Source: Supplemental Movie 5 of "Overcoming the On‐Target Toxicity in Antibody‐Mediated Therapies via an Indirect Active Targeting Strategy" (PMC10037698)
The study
The authors bind a CD47 antibody in advance to polymer (PLGA) nanoparticles coated with PEG-modified membrane from 4T1 mouse breast cancer cells, and test how the antibody and its carrier behave when they meet cells with different amounts of CD47 on their surface.

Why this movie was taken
It is one of a set made in a microfluidic chip meant to mimic flow in the body. The cells here are 4T1 cells called CD47-/- by the authors, although the methods describe siRNA knockdown, so CD47 is low rather than deleted. Companion movies use ordinary 4T1 cells. Cells stuck in the chip cavity are exposed to the flowing antibody-loaded particles and recorded in real time by fluorescence microscope. Green is the antibody (FITC); red is the membrane-coated nanoparticle (DiD); the grey image, apparently transmitted light, shows the cells. Single panel. No clock or scale bar is visible in the frames supplied; frame interval and duration are not stated.

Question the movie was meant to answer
Where do the antibody and nanoparticle signals go, relative to these cells, during flow?

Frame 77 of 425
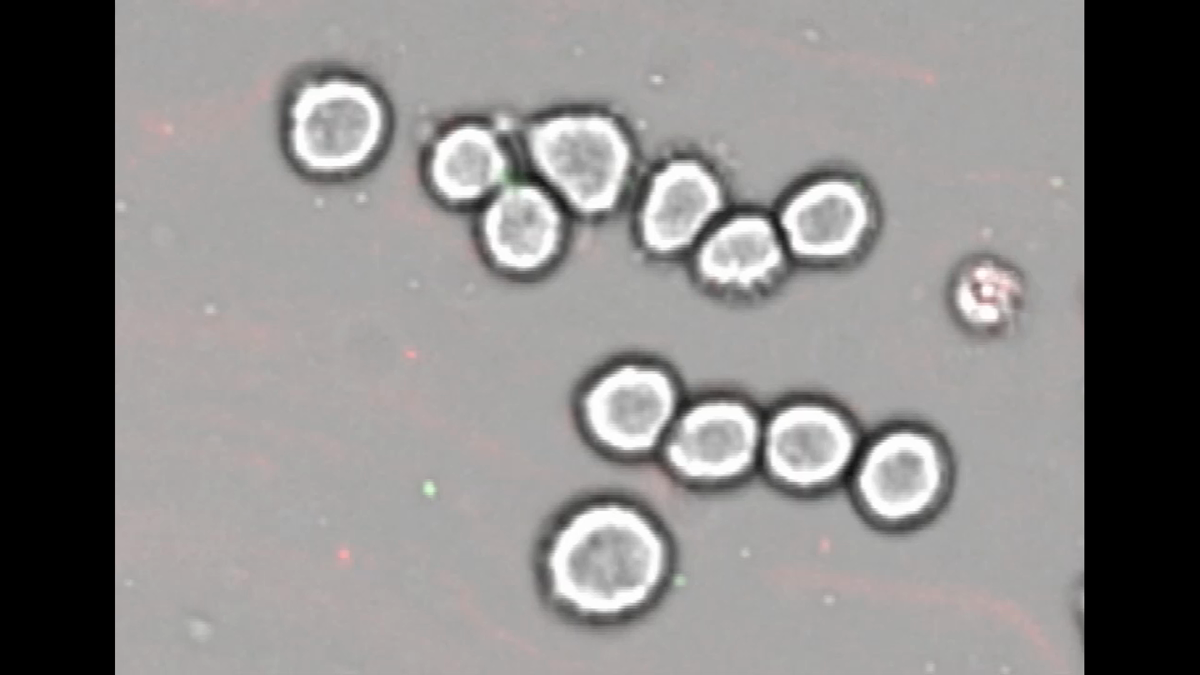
The system is a delivery contest between two membranes. Each PLGA particle wears a 4T1 membrane coat, whose own CD47 probably holds the pre-bound antibody. Because that bond is reversible, antibody can in principle leave the coat and rebind CD47 on a tumour cell, with or without its carrier. CD47 is normally abundant on tumour cells and signals "don't eat me" to macrophages through SIRPα. Knockdown leaves these cells few landing sites, so the experiment asks whether antibody stays with its carrier, is lost to the flow, or still reaches the cells.

The cells are round and mostly intact, alone or in short chains, as expected of suspended cells caught in the chip; a few have scalloped edges, possibly blebs. The particles have already arrived: DiD appears as scattered spots, faint streaks that are probably particles carried along during exposure, and a diffuse haze in the notch beneath the chain's first two cells, perhaps carrier lodged out of focus. No cell has an antibody or DiD rim. FITC is limited to a faint patch where three cells meet, possibly trapped in a sheltered gap, and small specks without obvious DiD. One bright speck lies off the cells; others sit at single points on the edges of the large cell, the upper group's end cell and, very faintly, the trio's largest cell. They could be bound, shed or clumped antibody, or particles with undetected DiD. One small, granular body carries DiD; it is probably a dying cell or debris, which can take up particles or dye nonspecifically.

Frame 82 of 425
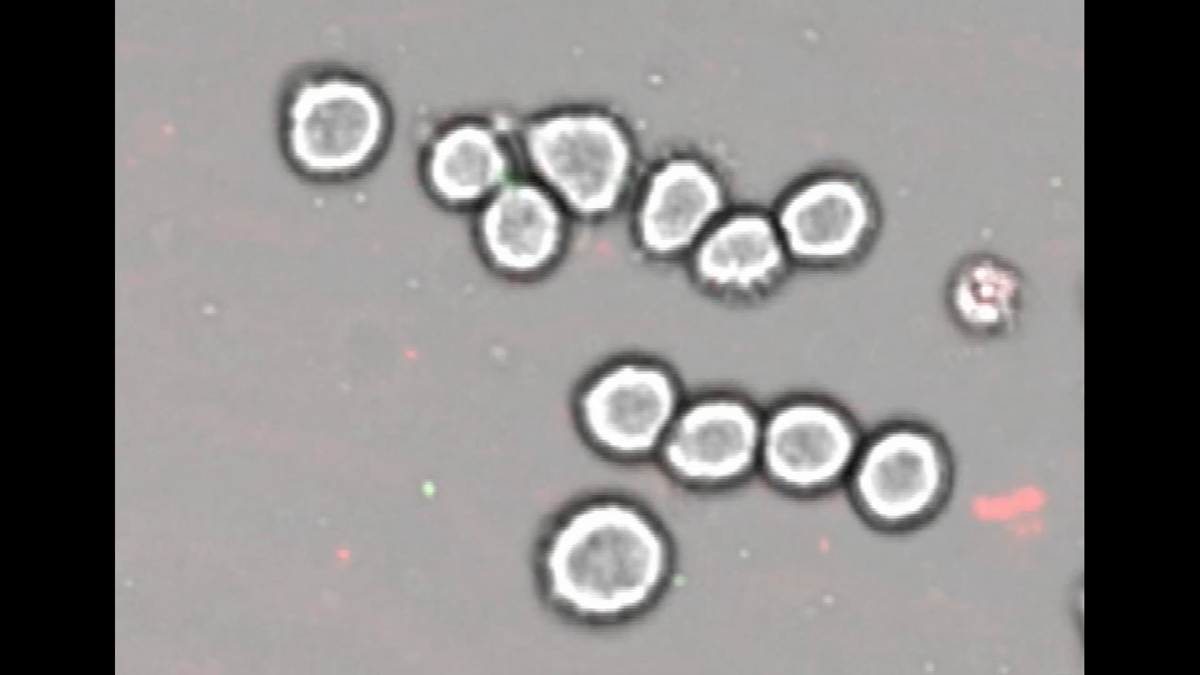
The flow is still bringing carrier past these CD47-low cells, and the cells are not visibly holding it. A bright DiD body with a fainter companion appears abruptly in the open fluid just beyond the end of the four-cell chain, clear of the nearest membrane. It is far brighter than the scattered spots, so it is probably a clump of many particles, elongated by movement during the exposure, though a membrane or PLGA fragment is possible. Earlier faint streaks have largely gone while several DiD spots and the bright FITC speck have stayed put, which supports the idea that streaks are particles in transit and suggests that the fixed spots are stuck to the chip.

The clump shows no FITC, but that does not prove its antibody has left: the signal may be too weak, or the two channels may have been recorded at different moments. The cells keep their shape and still lack an antibody or DiD rim, and the FITC patch between three of them has not visibly grown.

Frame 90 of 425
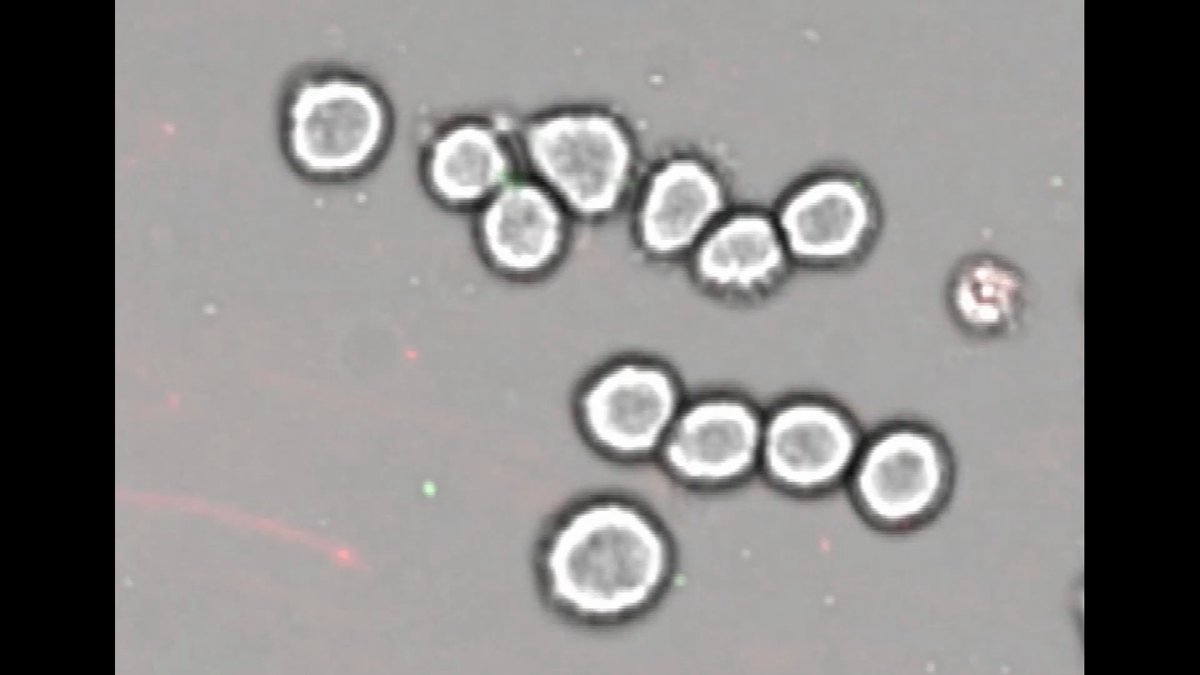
The carrier is still passing these CD47-low cells without being held. The bright DiD clump beyond the four-cell chain vanishes in a single step, leaving no residue on the nearest cell. It had looked frozen until then, probably because one exposure is repeated over several movie frames, so its apparent pause is not evidence of adhesion.

Upstream or downstream of the cells (one exposure cannot give direction), a new curved DiD streak, about two cell diameters long, ends near a spot that was already fixed. It is probably a particle or small clump following a flow line that bends around the large single cell, and it may simply have crossed the stuck spot.

A very faint DiD fleck now lies at the lower edge of the chain's end cell. It could be a brief contact or a particle passing above or below, so binding is unproven. No cell gains an FITC rim, and the patch between three cells is unchanged.

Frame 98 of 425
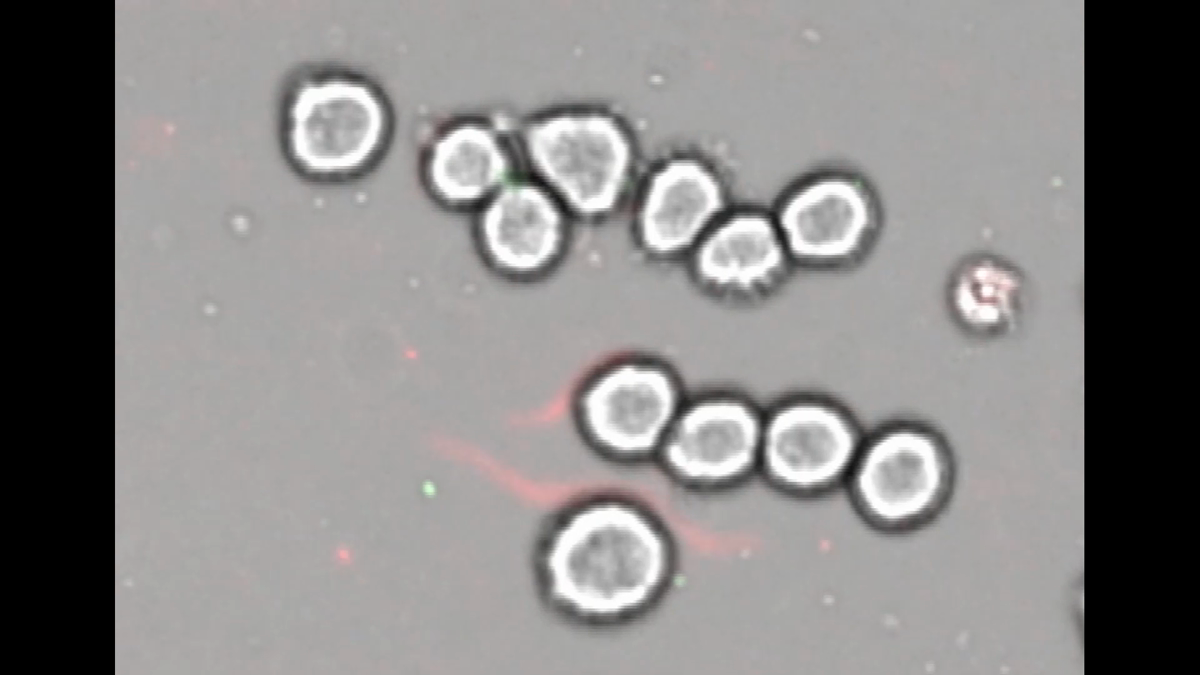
The flow now carries DiD-labelled carrier right along the surfaces of these CD47-low cells, so lack of encounters is unlikely to explain their bare rims. One streak threads between the large single cell and the four-cell chain, skirts the large cell and continues into open fluid beyond it, which fits a particle or clump swept past without being held. A second streak bends around the exposed flank of the chain's first cell and ends near its top. That is probably also transit, as fluid divides around the cells, but brief contact or the start of adhesion cannot be excluded until the arc is seen to clear or persist.

The previous curved streak is gone while the spot at its tip remains, supporting a passing particle that crossed a stuck one. The faint fleck on the chain's end cell is no longer evident, which weakens the case for stable binding there.

No FITC follows the new streaks, though dim signal or non-simultaneous exposures could hide it. The patch between three cells persists, and no cell gains an antibody rim.

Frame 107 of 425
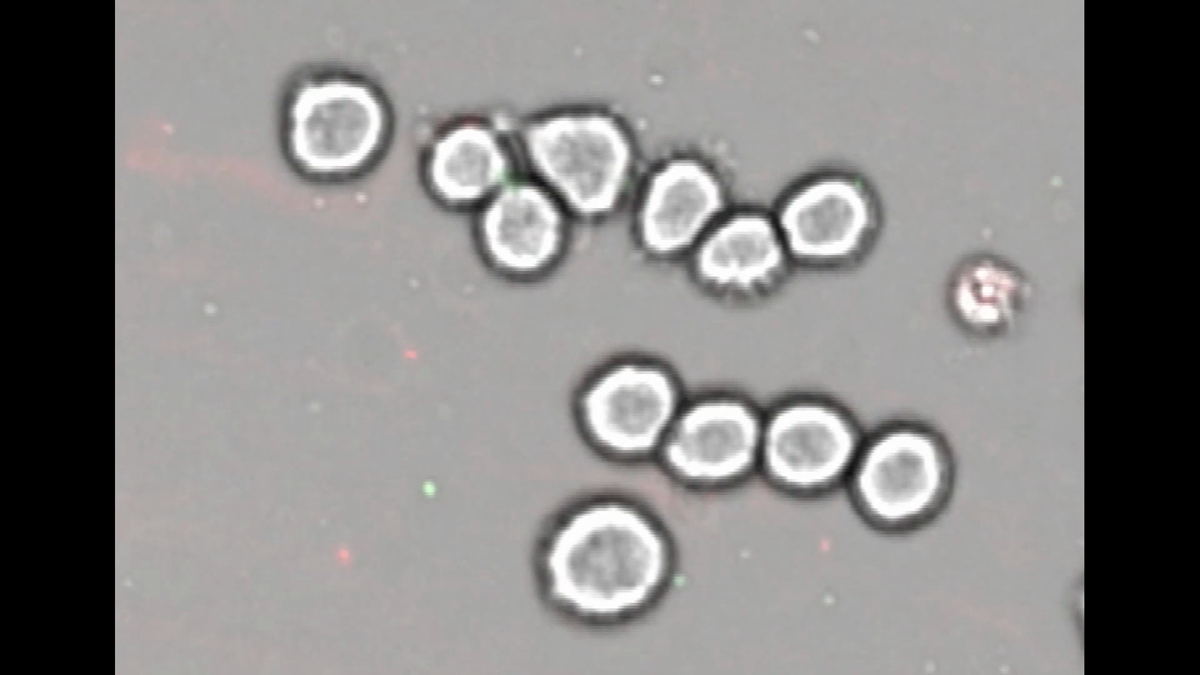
The CD47-low cell at the head of the chain has not retained the carrier that swept around it. The DiD arc along its exposed flank disappears in one step and leaves a bare edge, which settles the earlier question in favour of transit or very brief contact. The streak skirting the large cell clears too. What remains in that gap is faint wisps and a diffuse DiD haze in the notch under the chain's first two cells. The haze was there before the streak came, so it is not residue of this pass; it is probably carrier lodged earlier in the sheltered notch or on the chip beneath, out of focus. A new, dim, broad streak runs below the isolated cell near the trio, so carrier is still arriving.

Close passage therefore does not become capture here. With little CD47, a carrier-borne antibody has few sites from which to bridge the two membranes, and PEG probably limits nonspecific sticking, so drag can win. In other work, antibody-coated particles bound endothelium less as shear rose and more where the target was abundant (PMC4741872). The ordinary 4T1 movies are needed to separate CD47 loss from simply short contact.

The FITC patch and specks stay put without visible growth, and no cell gains an antibody rim; transfer of a few molecules could go undetected.

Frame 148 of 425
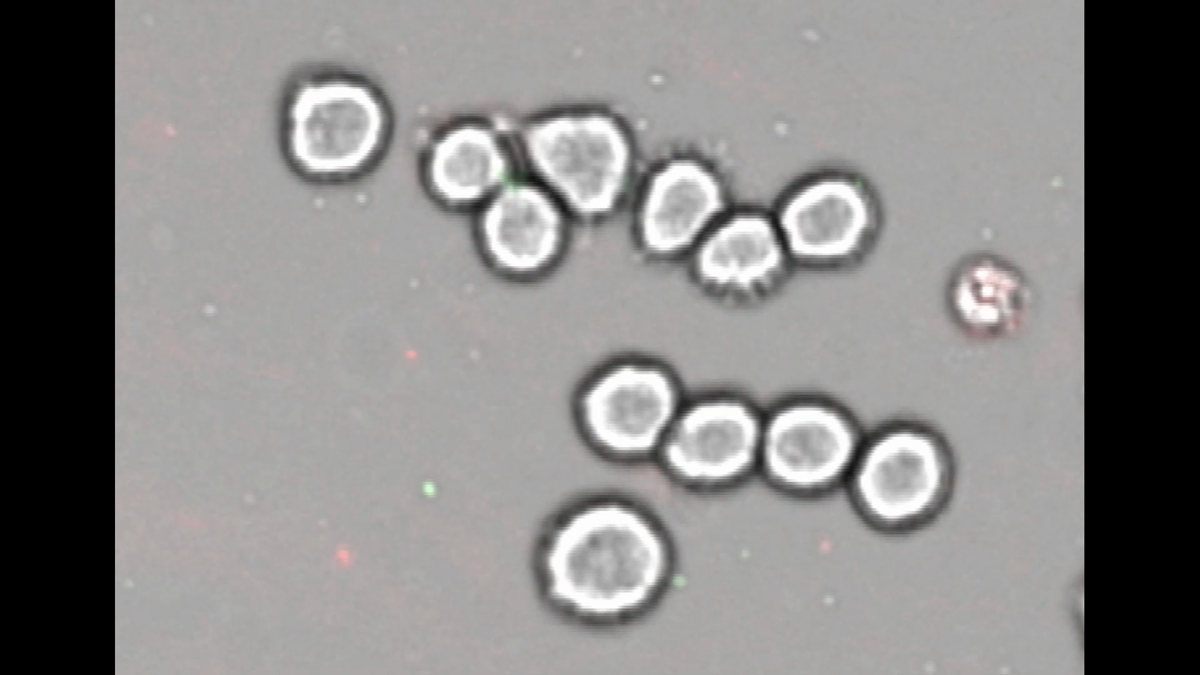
The CD47-low cells are still being brushed by carrier without keeping it. A bright DiD spot with a short tail appears against the outer flank of the trio's lower cell, the closest encounter of this interval, and is gone at the next view with no residue. That fits a clump deflected around the cell or held only briefly, with too few CD47–antibody bridges to resist drag, though it may have passed above or below the membrane. Fainter DiD flecks in the notch at the top of the trio and on the upper group's first cell, both seen once, are not retained either.

Other streaks come and go in open fluid, and few are evident by the end; arrivals are sporadic, so this need not mean the supply is falling.

Several DiD spots and the bright FITC speck persist off the cells, so bleaching is unlikely to explain the bare rims. The only new FITC is a very faint speck on a small bead or fleck of debris already lying in open fluid beyond the large cell. Antibody, or antibody-bearing material, can therefore settle here without a cell. The FITC patch between the three cells does not visibly spread, which favours trapped or already bound antibody over continuing accumulation. Cell shapes are unchanged.

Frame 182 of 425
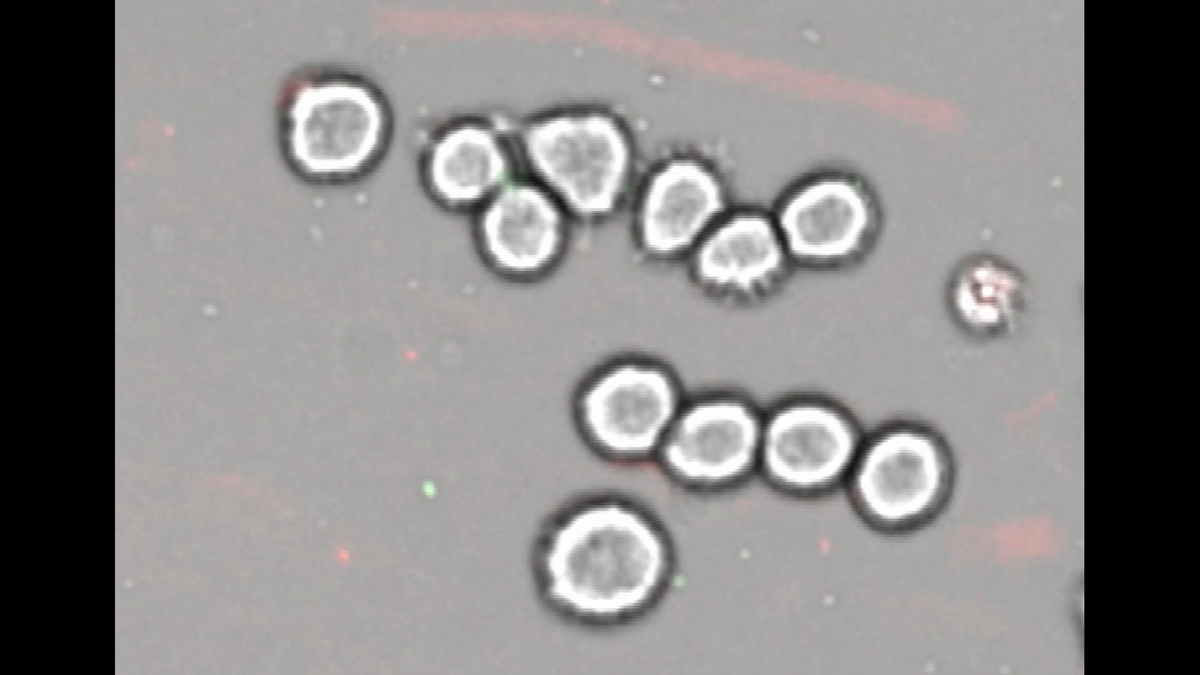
The flow is still delivering carrier, and the isolated cell beside the trio now has the most suggestive contact so far. A compact DiD spot sits on its outer flank, is gone at a later view, and then a dimmer DiD arc lies a little further round the same edge. The unsmeared spot suggests a particle or clump slowed or briefly held, perhaps where flow stagnates against the cell. The arc could be that particle creeping round the membrane or a second arrival; the gap between sightings favours separate, weak encounters. Sparse CD47 bridges would fit, but so would purely hydrodynamic slowing.

Elsewhere, long, broad DiD streaks bend past the large cell and later sweep above the whole group. They are probably fast particles out of focus, higher in the channel, where flow outruns that near the wall. This confirms that supply had not stopped.

A faint DiD trace under the chain's first two cells is unproven binding. No cell gains an FITC rim, and the trio's patch is unchanged.

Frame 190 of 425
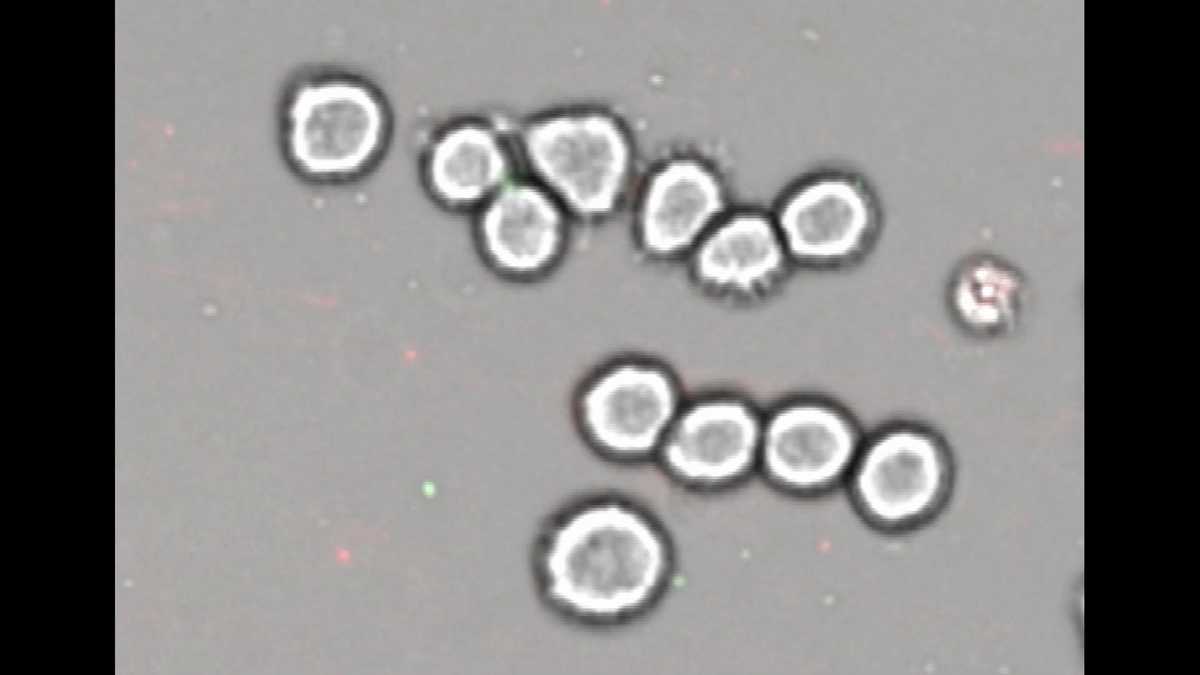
The isolated CD47-low cell has not kept the carrier on its flank: the DiD arc disappears in one step and leaves a bare edge. This favours separate, short-lived encounters over a particle creeping round the membrane into stable adhesion. The short trace along the underside of the chain's first cell also clears in one step, so it too was probably carrier passing through the gap. The diffuse DiD haze in the notch just beneath it stays as it was before, so that notch holds or overlies some older carrier while shedding the new arrival. Too few CD47–antibody bridges to resist drag would explain the losses, but so would weak contact alone.

The broad streaks above and beyond the cells clear together, as expected for particles in transit. Short, dim DiD dashes replace them in open fluid, probably slower, smaller or out-of-focus carrier. Faint DiD now fringes the outer edge of the chain's first cell, too weak to call binding.

A tiny FITC speck persists at the outer edge of the upper group's end cell, without evident DiD. It could be bound antibody or a fleck stuck to the chip beneath. The trio's FITC patch is unchanged.

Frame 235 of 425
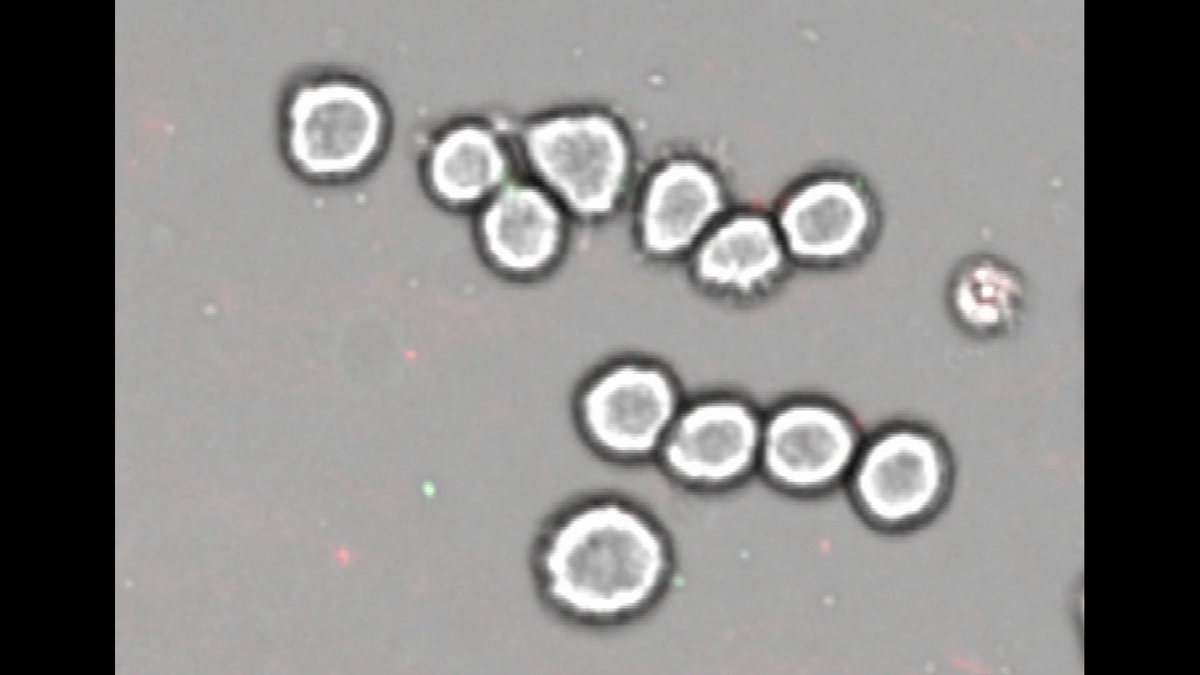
The CD47-low cells still do not hold carrier on their open surfaces, but DiD now appears in the clefts between neighbours. The isolated cell took another close pass: a curved DiD streak ran up to its lower flank and ended against the membrane, then was gone at the next view with no residue. The faint fringe on the chain's first cell also cleared, so it was transit or weak contact too.

By the end, DiD lies in the notch between the upper group's last two cells, and a smaller fleck sits where the chain's third and fourth cells meet. Fluid in such crevices probably moves slowly and two membranes lie close, so a particle could linger there with few CD47–antibody bridges, or none. Both signals are new, so retention is untested.

Streaks continue to come and go in open fluid, so delivery goes on. FITC does not visibly accompany the new DiD; the trio's patch is unchanged and no cell has an antibody rim.

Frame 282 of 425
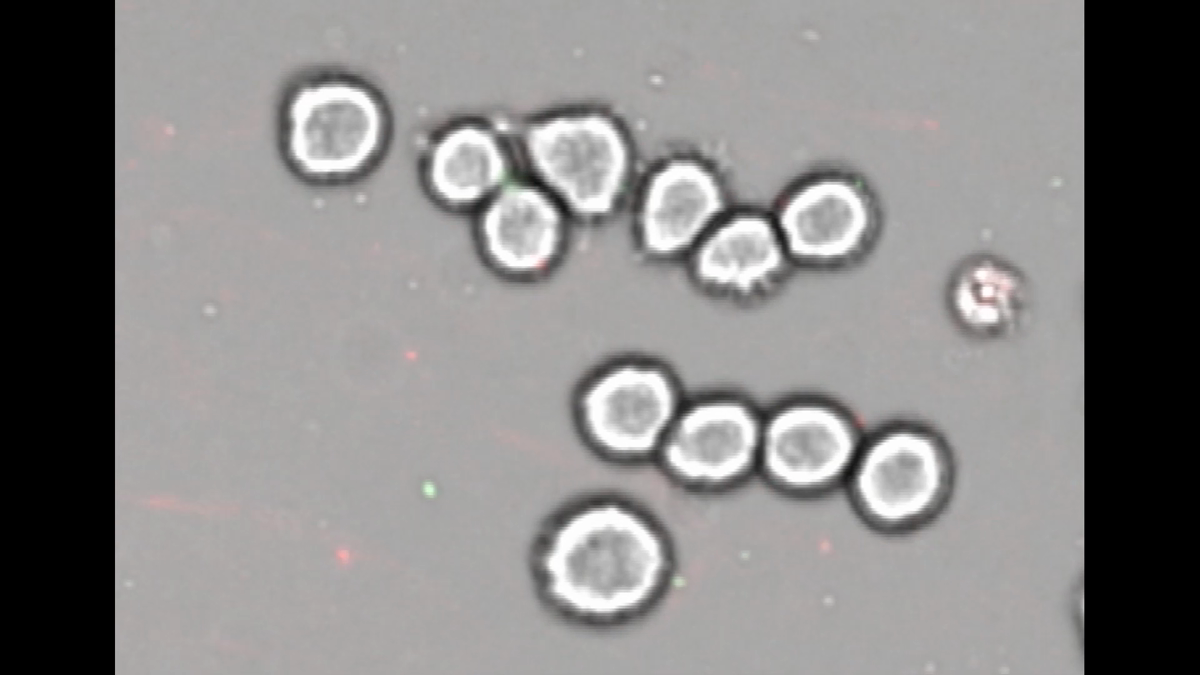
The two crevice sites from the last view have now been tested, and they differ. The notch between the upper group's last two cells loses its DiD at the next exposure, so shelter alone did not hold that carrier; a small DiD fleck on the notch side of the end cell at the close is a new arrival. The small fleck where the chain's third and fourth cells meet is still there, the longest-lasting compact DiD signal yet beside these CD47-low cells. It could be a particle wedged between two membranes, held by residual CD47 left after knockdown, or stuck to the chip beneath. Without visible FITC, antibody-mediated binding is unproven.

Open surfaces still release what they meet. A broad DiD streak threads between the chain and the large cell, then clears. Separate spots on the isolated cell's side facing the trio, under the chain's second–third junction and on its end cell each vanish by the next view. A new compact spot sits on the lower edge of the trio's bottom cell, its retention untested. The trio's FITC patch is unchanged, and no antibody rim forms.

